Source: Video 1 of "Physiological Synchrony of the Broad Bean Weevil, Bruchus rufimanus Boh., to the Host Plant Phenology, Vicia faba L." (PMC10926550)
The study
The authors collected weevils weekly from adjacent winter-sown and spring-sown field bean plots at Boigneville, France, recorded plant stage, dissected the insects to assess reproductive state, body fat and gut contents, and tested feeding on pollen of other plants.

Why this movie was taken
It has no caption and the text does not cite it. Its opening title reads "Key steps of Bruchus rufimanus biological life cycle", so it appears to be an edited illustration of the insect's biology, not one continuous experiment. The title is printed over a beetle in a white flower held between fingers; the closing frame credits Rachid Hamidi and Brigitte Frérot, INRAE Versailles, over a close-up in a round field of view. The journal logo is overlaid. No fluorescent marker or treatment is stated. Many frames repeat (about 485 distinct of 2484). Location of each shot, magnification, playback speed and real timing are not given; there is no clock or scale bar in the frames seen.

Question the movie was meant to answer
What do the stages of this weevil look like, what do they do, and where on the plant are they found?

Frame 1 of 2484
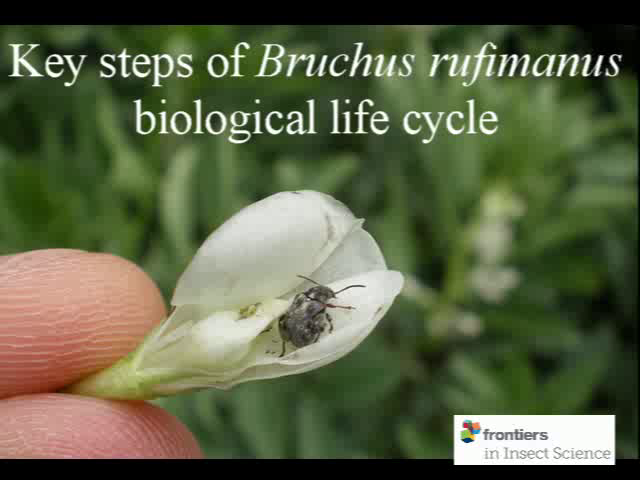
The system is a seed beetle and the legume it depends on: *Bruchus rufimanus* and *Vicia faba*. From other work, the weevil has one generation a year. Adults overwinter in reproductive diapause, then enter bean fields in spring around flowering, where they feed on pollen and nectar. This feeding, with lengthening days, is thought to help end diapause and fuel egg maturation. Females glue eggs to young pods; each larva bores through the pod wall into a seed, eats the cotyledons and pupates there, and the new adult leaves through a round hole. The plant therefore serves as adult food, egg-laying site and larval nursery in turn, so the insect's reproduction must keep pace with flowering and pod set. The movie illustrates these steps rather than testing a treatment.

Here the cycle is represented by an adult at the flower stage. It sits inside a bean flower, beside the pale inner petals that normally enclose the stamens and pistil, within reach of pollen. Its antennae are extended, as in a beetle sampling floral odours, and its wing covers carry the mottled scales typical of the species. Neither feeding nor mating is visible, and its sex and reproductive state cannot be judged. The flower is hand-held, so the beetle's exposed position may partly reflect handling.

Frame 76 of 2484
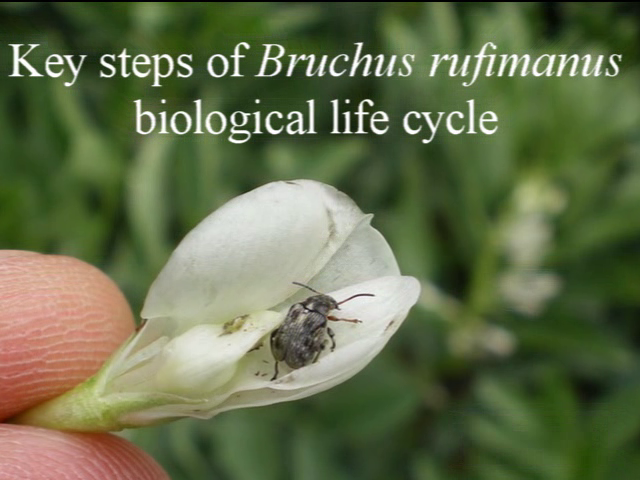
Neither the weevil nor the flower changes here: the beetle holds exactly the same posture, antennae and legs included, while the whole scene enlarges evenly. This is a zoom into a still photograph, so it cannot show whether the beetle was feeding, walking or resting, and the extended antennae noted earlier are a posture, not evidence of odour sampling.

The closer view does strengthen the identification and the setting. One foreleg is reddish against an otherwise dark body, matching the pale forelegs that give *rufimanus* ("red-handed") its name. Beside the beetle, the inner petals bear a small yellow-brown patch, which could be exposed anthers, chewed tissue or simple bruising, and dark specks on the nearby petal might be frass. Neither is proof of feeding. The blurred flowering stem behind suggests the surrounding crop is in bloom, when pollen is available to adults.

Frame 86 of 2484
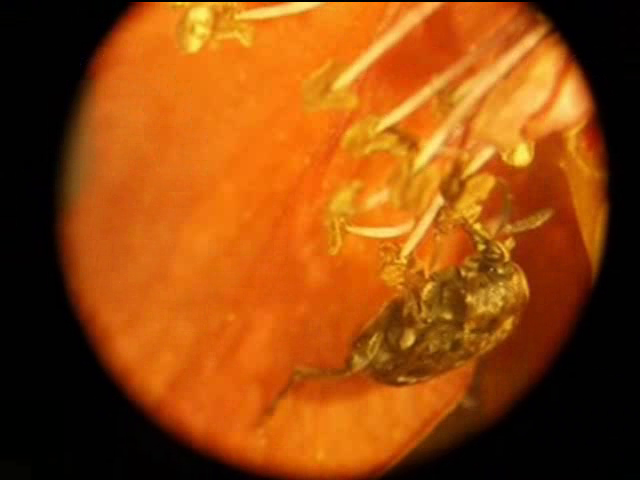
The weevil now appears at what is probably a pollen source outside its host crop, which would make this the adult feeding step. This is a new shot, so the beetle did not move here from the bean flower. The flower bears numerous separate stamens on long, free filaments over a broad open petal. In *Vicia faba*, most of the ten stamens are fused into a sheath inside the keel, so this is almost certainly another plant, though I cannot name it.

The beetle clings beneath the stamens, its head against an anther, forelegs apparently gripping it and a hind leg stretched back across the petal. That posture fits pollen feeding, but its position barely changes and no chewing or swallowing is resolved. From other work, emerging adults visit other flowers before beans bloom, and pollen supplies protein and lipids for restoring reserves and maturing eggs. Non-host pollen may therefore sustain them, while larvae still require bean seeds.

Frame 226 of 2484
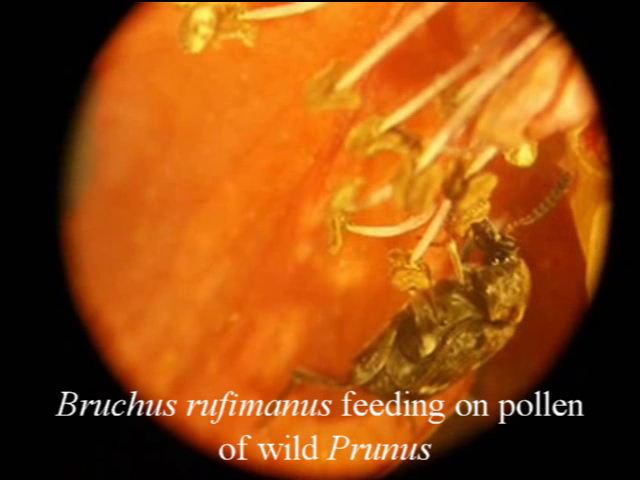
The weevil keeps working one flower's stamens, and the caption settles the plant left unnamed earlier: it is wild *Prunus*, whose many free stamens offer exposed pollen without a keel to push open. The beetle is clearly alive and active. Its head stays against the same anther but dips and shifts slightly, a pale foreleg comes into view bracing towards the stamen, and its body tilts while it keeps its hold. One antenna swings from beside the head to a raised, outstretched position and stays extended.

Small head movements at a held anther fit mouthparts gathering pollen, supporting the caption, although no grain is seen entering the mouth and the anther does not clearly shrink. The antennal swing may be sensory or may simply clear the stamens. Wild *Prunus* generally flowers in early spring, so it probably feeds adults before bean flowers open; this shot cannot show whether that pollen ends diapause or matures eggs.

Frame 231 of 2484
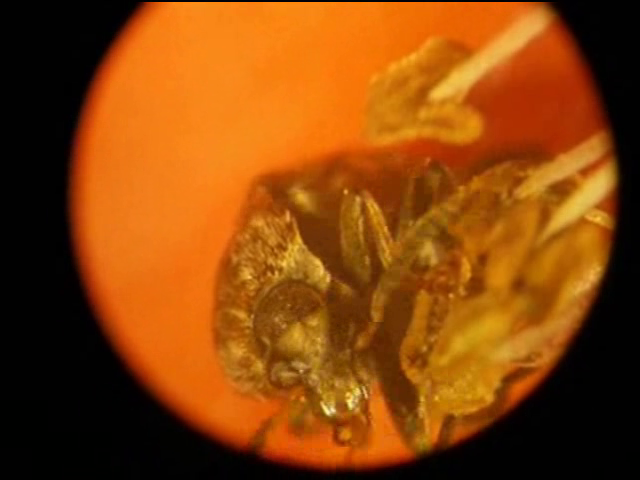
The weevil's feeding equipment comes into view in a closer shot, probably of the same *Prunus* flower: this is a cut, so the change in posture is not a movement, and it may not be the same individual. The head narrows below the eye into a short, blunt muzzle that holds the mouthparts. From other work, such beetles have biting mandibles, with palps that taste and handle food, well suited to taking pollen from open anthers. Here the mouthparts point past the nearby anthers, and a small amber body at their tip could be a palp, another mouthpart or a bit of food, so I cannot call this a bite.

An antenna, paler at its base and darker beyond, rises from beside the eye and reaches across toward the anthers, where it could pick up odour or touch. Dense scale-like hairs cover the thorax behind the head; they could carry pollen, but none is clearly resolved on them.

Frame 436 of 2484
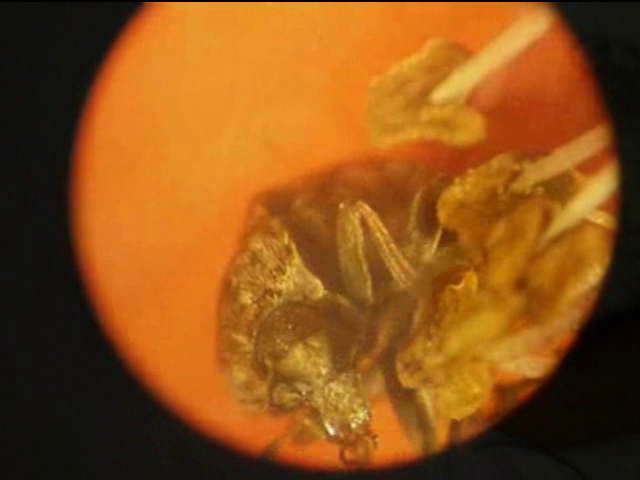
The weevil alternates between bringing its mouthparts to the *Prunus* anthers and turning away, while its body stays anchored. The scale-covered thorax barely shifts as the head swivels on the neck: it faces the nearest anther, swings aside, returns to it, then turns away again. The mouthparts pointing past the anthers earlier were therefore one phase of this scanning. With the head square on, the rounded dome behind the face proves to be its crown, not an eye.

At each return the muzzle meets the anther and forelegs brace near it, as expected if legs steady the flower while mandibles work. During the second return that anther's margin buckles and looks torn, but most of it springs back once the head leaves, so much of the change was pushing or pulling; lost tissue cannot be shown, and no pollen is seen entering the mouth. Both antennae keep changing direction, one sweeping over the anthers and later behind the thorax. They probably sample odour and touch, helping the beetle choose where to feed next.

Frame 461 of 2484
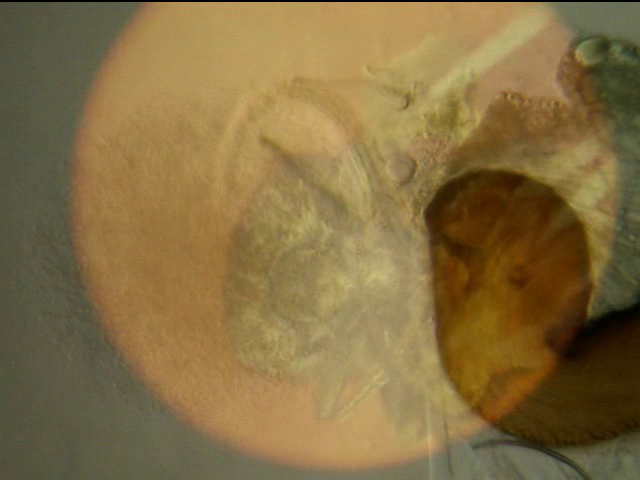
The weevil finishes another turn of its *Prunus* scanning before the movie leaves it. Its head, which had been pointing away, swings back until the muzzle faces the anthers, and a bent leg comes forward beneath it, while the scaly thorax stays anchored. This repeats the alternation already described; no bite is visible.

The subject then dissolves into what is probably a transmitted-light view of a dissected insect, so none of its structures emerged from the feeding beetle. Thin, folded, translucent membranes suggest soft internal tissue, and small round bodies could be fat droplets or bubbles. A sharply bounded, dark amber body with a finely fringed margin bends sideways, as a stiff, sclerotised internal part would; the anther overlapping it adds to its mottling. The study examined gut contents, body fat and reproductive organs, which link pollen feeding to reproduction. A hard, curved part would suit a female's sperm store better than gut or fat, but no label yet says which is shown.

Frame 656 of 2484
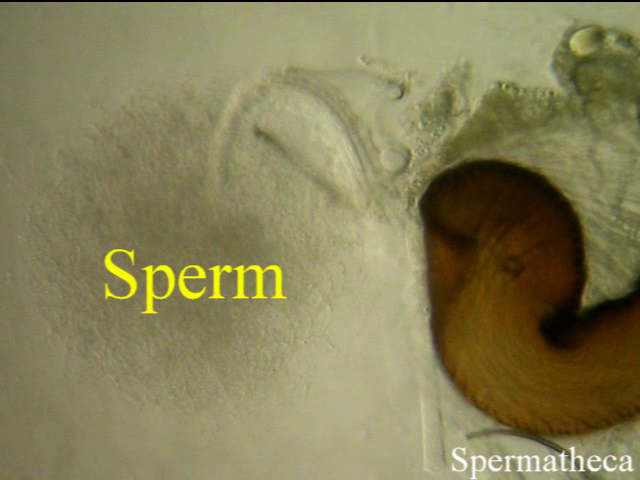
This is the female's sperm store, with sperm beside it, so the movie has moved from adult feeding to the outcome of mating. The captions name the dark body as the spermatheca; its fringed edge is the organ's own finely ridged wall. The stiff wall bends into a hook, and striated fibres fan across its inner curve. In related beetles, a muscle joining the two arms of the spermatheca contracts to move sperm out (PMC5740417), so these fibres are probably that muscle.

The sperm form a dense, fine-textured cloud thinning at its edge, probably spilled when the tract was opened. If they came from this female, she had mated. Her eggs could then be fertilised as they are laid, even long after mating. The cloud keeps much the same extent, but the threads along its rim facing the spermatheca steadily rearrange: their pattern correlates at about 0.9 five frames apart and only about 0.45 after 120 frames, while the nearby tissue and membrane stay above 0.9. Video noise would not accumulate like that, so the sperm are probably moving, though slow passive shifting could contribute.

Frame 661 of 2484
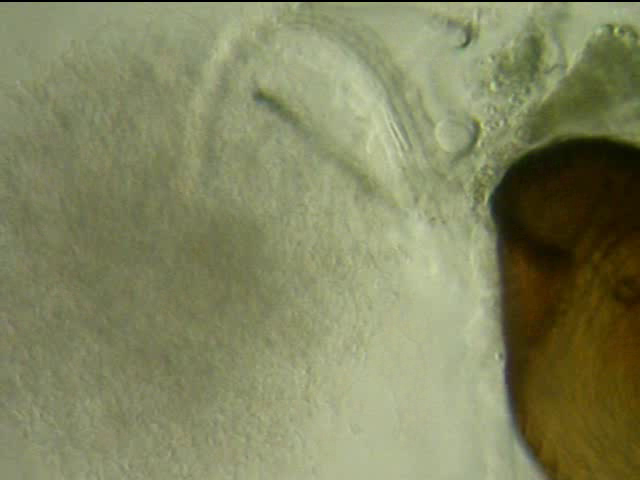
The sperm and the spermatheca do not change here. The cloud, the curved membrane over its edge and the hooked wall all enlarge together and keep their relative positions, so this is a magnified view, not sperm spreading or the spermatheca swelling or contracting. Muscle pumping, which could expel sperm in a living female, is not seen.

The closer view shows the cloud's thin margin as a mesh of very fine, wavy threads rather than separate round grains. That fits insect sperm, which are typically long, slender cells with most of their length in the tail, packed so densely that the centre looks darker. Single cells cannot be followed, so the view shows neither swimming nor viability. The curved, translucent, thin-walled structure between cloud and spermatheca may be a fold of the reproductive tract or part of a duct, but no connection to the sperm store is resolved, so the route by which the sperm escaped remains unknown.

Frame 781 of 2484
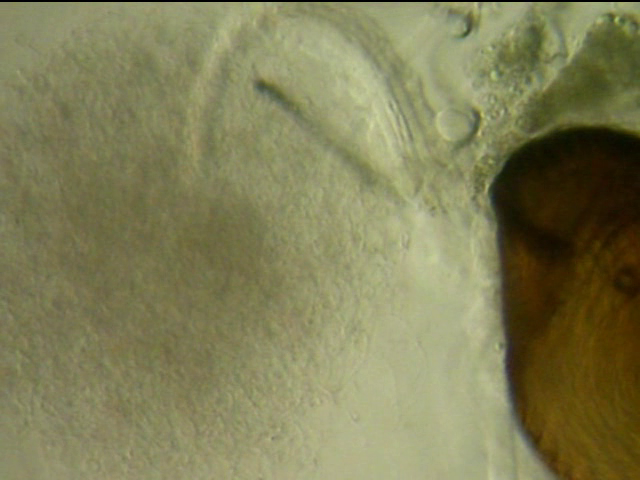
The sperm mass and spermatheca keep their arrangement: the cloud stays dense at its centre, the hooked wall neither flexes nor relaxes, and the round body and granular tissue beside it drift slightly together with everything else. Such a shared shift points to the preparation or camera moving, not to muscle pumping sperm out. No stream of sperm leaves the store, and the cloud's margin does not advance toward it.

The fine, wavy texture at that margin keeps changing while the overall outline holds. After the shared drift is removed, its pattern correlates at about 0.9 five frames apart and about 0.5 after 120 frames, whereas the granular tissue stays at 0.96 or more; noise would not build up with time, and a focus change would alter the tissue too. Live sperm beating their tails while tangled together would look like this, since crowded cells can wriggle without travelling far. Motility is therefore likely, although passive jostling is not excluded. A few faint, curved threads in the clearer zone beside the cloud are perhaps isolated sperm or strands of secretion. None can be followed as a swimming cell.

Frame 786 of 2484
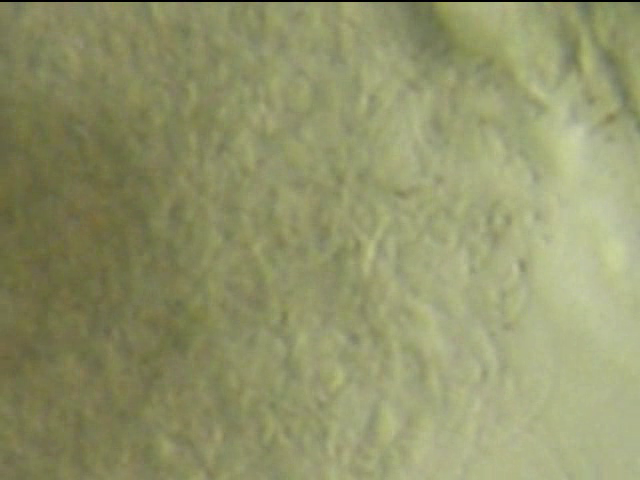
The sperm mass is now seen at its edge, where the packing loosens enough for the fibrous make-up of the cloud to show. This is a cut to a closer view of apparently the same preparation, since the end of the translucent membrane and the clear zone below it are still recognisable, so the spermatheca has only left the view and the sperm have not advanced.

Near the clear zone, the threads curve into short arcs and loops, some lying side by side, whereas the interior stays too dense to separate. Neighbouring long sperm often align or coil together in insects, so the arcs may be small groups of tails. The tiny dark points among them, one lying just beyond the margin, could be thread crossings, debris or heads, but no head is distinguishable from a tail. Because the change comes at the cut, it adds nothing to the slow rearrangement already seen at the rim, which is still the evidence for motility.

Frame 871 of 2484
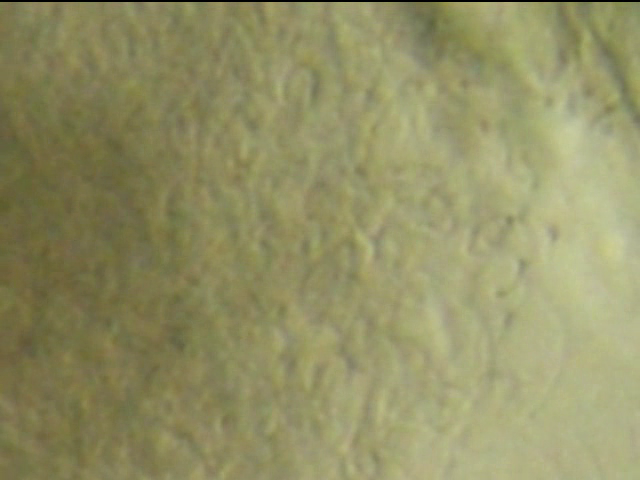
The sperm at the edge of the mass are probably alive and beating, because their threads now rearrange one by one while the nearby membrane stays almost still. Drift of the preparation would shift everything together, and video noise would not reshape recognisable threads over several frames. Inside the margin, one pale thread goes from nearly straight to bent. Nearer the clear zone, a small curl closes into a ring, then loosens again. After drift is removed, the thread pattern has largely turned over within 80 frames (correlation about 0.3), while the membrane keeps its pattern (above 0.8). Focus changes or passive jostling could still contribute.

The mass does not spread: its margin holds, and a long, faint arc in the clear zone keeps roughly its place. Tails tangled with their neighbours would bend and coil without carrying the cells far. The dark point just beyond the margin fades and returns but does not travel off, so it is not a cell swimming away. Motile sperm would suggest the store still held usable cells, though fertilising ability is not tested.

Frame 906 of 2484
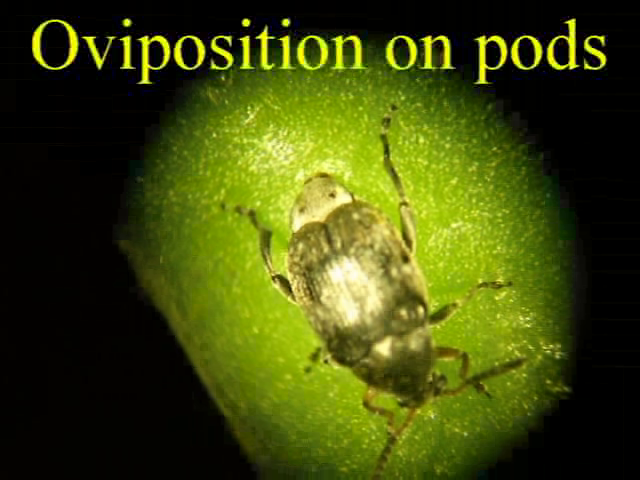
The female now appears at the egg-laying step, on the pod in which her larvae would feed. The sperm view dissolves into this shot, so nothing shows that she is the insect whose spermatheca was opened. The caption gives her sex and task, and her reddish forelegs and the pale mark where thorax meets wing covers fit *B. rufimanus*.

She stands flat on the green pod wall with legs spread and antennae reaching forward. The wing covers stop short of the abdomen's end, leaving a pale, dark-spotted terminal plate, the pygidium, exposed. In seed beetles generally, the ovipositor extends from beneath this plate and places an egg with a secretion that glues it down. Here her legs, antennae and abdomen tip hold still, and neither ovipositor nor egg can be made out. She may be pausing, inspecting the surface or laying out of sight under her body, so oviposition itself rests on the caption for now.

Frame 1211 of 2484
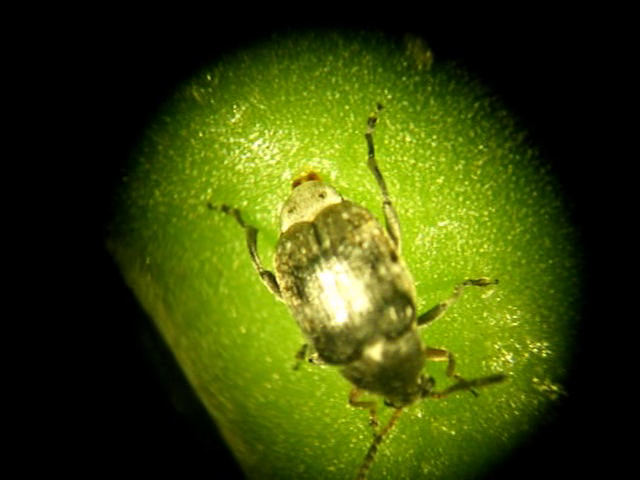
The female is probably placing an egg. An amber structure extends beyond the tip of her pygidium, where only a thin dark rim was visible before, while all her feet keep their places on the pod. It is probably the end of the abdomen opened around the ovipositor, or the ovipositor's base. Later she begins to draw this tip forward, by roughly a third of its final retreat, and a pale, yellow, translucent edge is left showing between the amber structure and the pod. That edge could be the outer end of an egg or soft ovipositor membrane; no complete egg outline is seen.

A second weevil walks up from behind her as the amber structure extends, reaches its antennae over her wing covers and side, passes close alongside and leaves. Beetle antennae commonly read surface chemicals by contact, so it was probably sampling her, but its sex is unknown and it does not mount. She holds the amber structure against the pod while it is beside her and starts drawing forward at about the time it goes. Such steadiness would suit a female committed to placing an egg. Several adults sharing one pod could also lead to many larvae in its seeds.

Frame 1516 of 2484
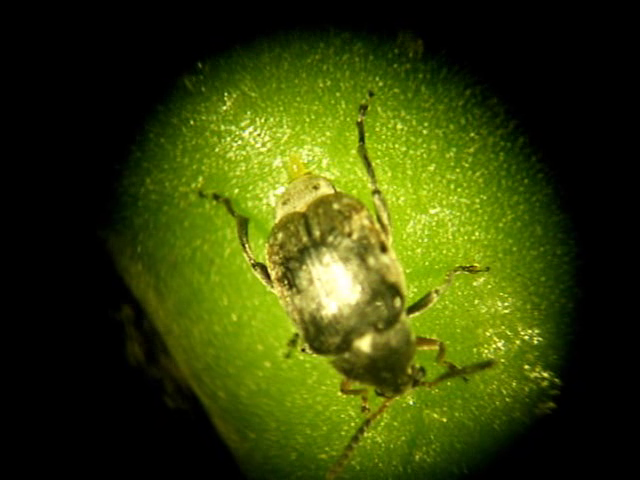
The female is drawing the end of her abdomen forward off what is probably an egg already resting on the pod. The amber structure slips back under the pygidium and uncovers more and more of a pale, yellow, translucent body. Its outer end stays in one place on the pod surface while her pygidium retreats from it, so the body lengthens by being uncovered and is not pushed outward. An ovipositor being everted would extend its free end, so this favours an egg stuck at its outer end; *B. rufimanus* eggs are also yellowish and translucent. Its inner end is still covered and no glue is resolved, so laying is not complete.

Her feet keep their footholds and her head and forward-spread antennae hardly move; the abdomen and wing covers do the work, tipping slightly forward and tucking the pygidium under. This weakens the idea that she is simply resting. Another weevil moves dimly along the shaded flank of the pod through much of this time, but it does not approach her.

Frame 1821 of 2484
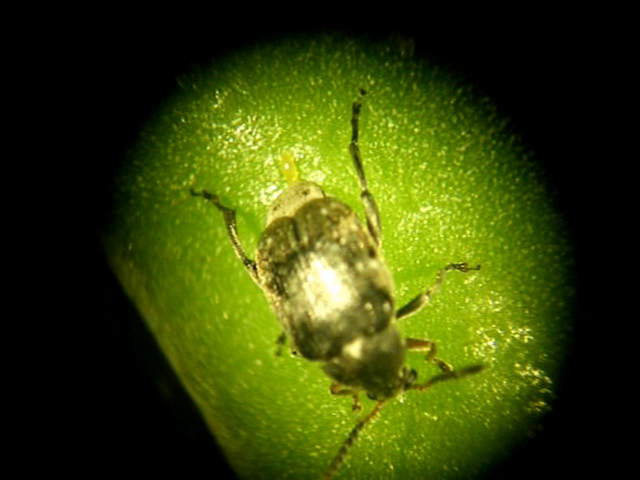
The female is most likely depositing an egg. The yellow body behind her is now a smooth, elongate, round-ended oval with a shiny surface, as an egg would be. Its outer end keeps its place on the pod while the pygidium draws a little farther forward and then stops, so she has backed off most of an egg already stuck down. Its inner end still meets her abdomen, so complete release is not yet shown. Seed beetles generally attach eggs with accessory-gland secretion, but no glue is resolved here.

Another weevil interrupts from her flank, coming over the pod's edge. It reaches an antenna toward the emerging egg and abdomen tip, then leans over the end of her abdomen with its head, antennae and forelegs on her wing covers before crossing closely behind her, its legs trailing over her tip and the egg. It does not climb on fully or dislodge the egg, and she keeps her footholds. Staying put probably protects the placement until the egg is free; whether the visitor sensed the egg or her is unknown.

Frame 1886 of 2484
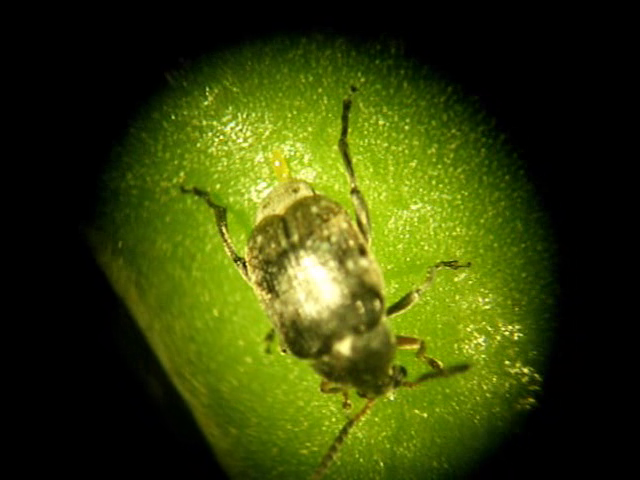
The female is holding still with the egg probably not yet free. The yellow oval still meets the tip of her abdomen and gets no longer, and no gap opens between egg and body. Her feet and antennae stay as they were, and the small late shift carries the pod surface along with her, so it is not a step. The forward draw of the pygidium that uncovered the egg has stopped.

No other weevil is in view now, and the recent contact across her abdomen has not made her walk away or pull back. A pause at this point could give the egg's adhesive coating time to grip the pod wall, or fall between bouts of muscle contraction that push the egg out; neither secretion nor contraction is visible, so both are guesses.

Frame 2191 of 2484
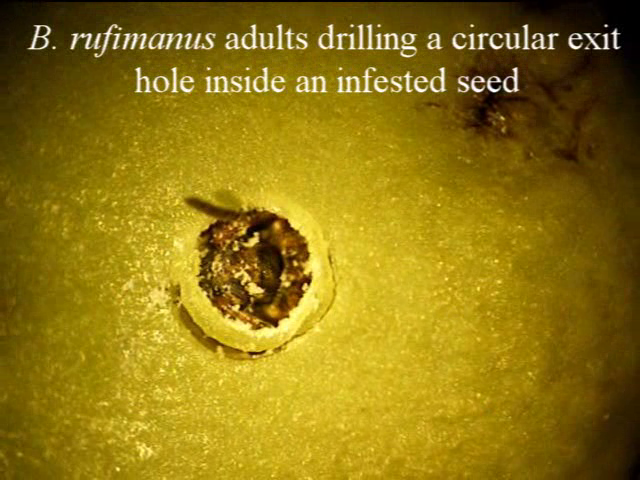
The female has laid her egg and left it attached to the pod. She walks forward out of view while the yellow oval keeps its place and shape on the pod wall, which confirms that it was an egg and not an ovipositor. That it stays put fits a glued attachment, although the glue itself is not seen.

The movie then dissolves to the end of development, skipping larva and pupa: a new adult waits behind a round opening in a seed, which the caption says it is drilling. Its head fills the hole; the dark, curved surface behind the crumb-dusted face is probably the crown, like the rounded crown of the adult on *Prunus*. The ragged rim and pale crumbs on the face fit mandibles cutting the seed coat, and a small patch of crumbs on the coat beside the ring grows, so loose material is probably being pushed out. In related seed beetles, the larva first thins this exit window, leaving the adult a weak lid. One antenna, with its shadow beside it, draws in to the rim, rises far out, then drops low again, probably sampling outside air. The hole does not clearly widen, staying about seven tenths as wide as the ring.

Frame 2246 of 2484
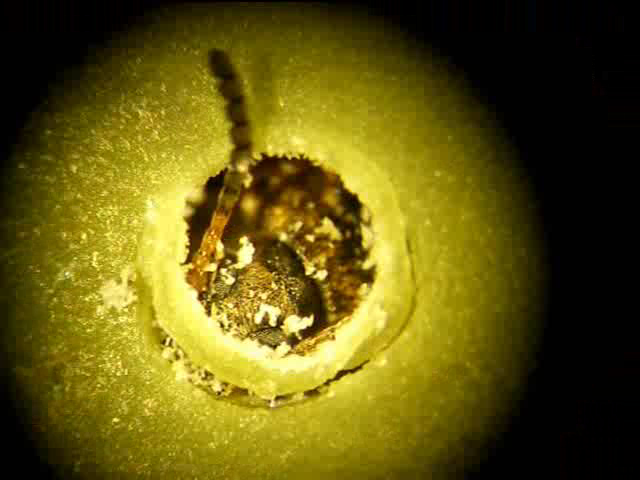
The new adult is still enclosed in the seed, sampling the outside and probably working at the rim between pauses. One antenna rises from lying low over the seed coat to nearly upright, slowly and then more abruptly, while the head shifts only slightly. The movie then cuts closer, so the larger opening is not growth; measured against the pale ring around it, the hole has not clearly widened.

The closer view shows a finely notched inner edge, as expected from many small mandible bites, and the head now tilts its lower face toward that edge. No bite is resolved. A crack encircles the pale ring, perhaps the border of the larva's thinned exit window, where the remaining coat could be bitten or pushed free. Pale crumbs now lie in this crack where little showed before the cut, so cutting probably continued in the time left out.

The antenna's reddish base and dark, beaded outer part match the adults on *Prunus*. The textured dome is probably the haired front of the head, with the smoother, pitted crown behind it.

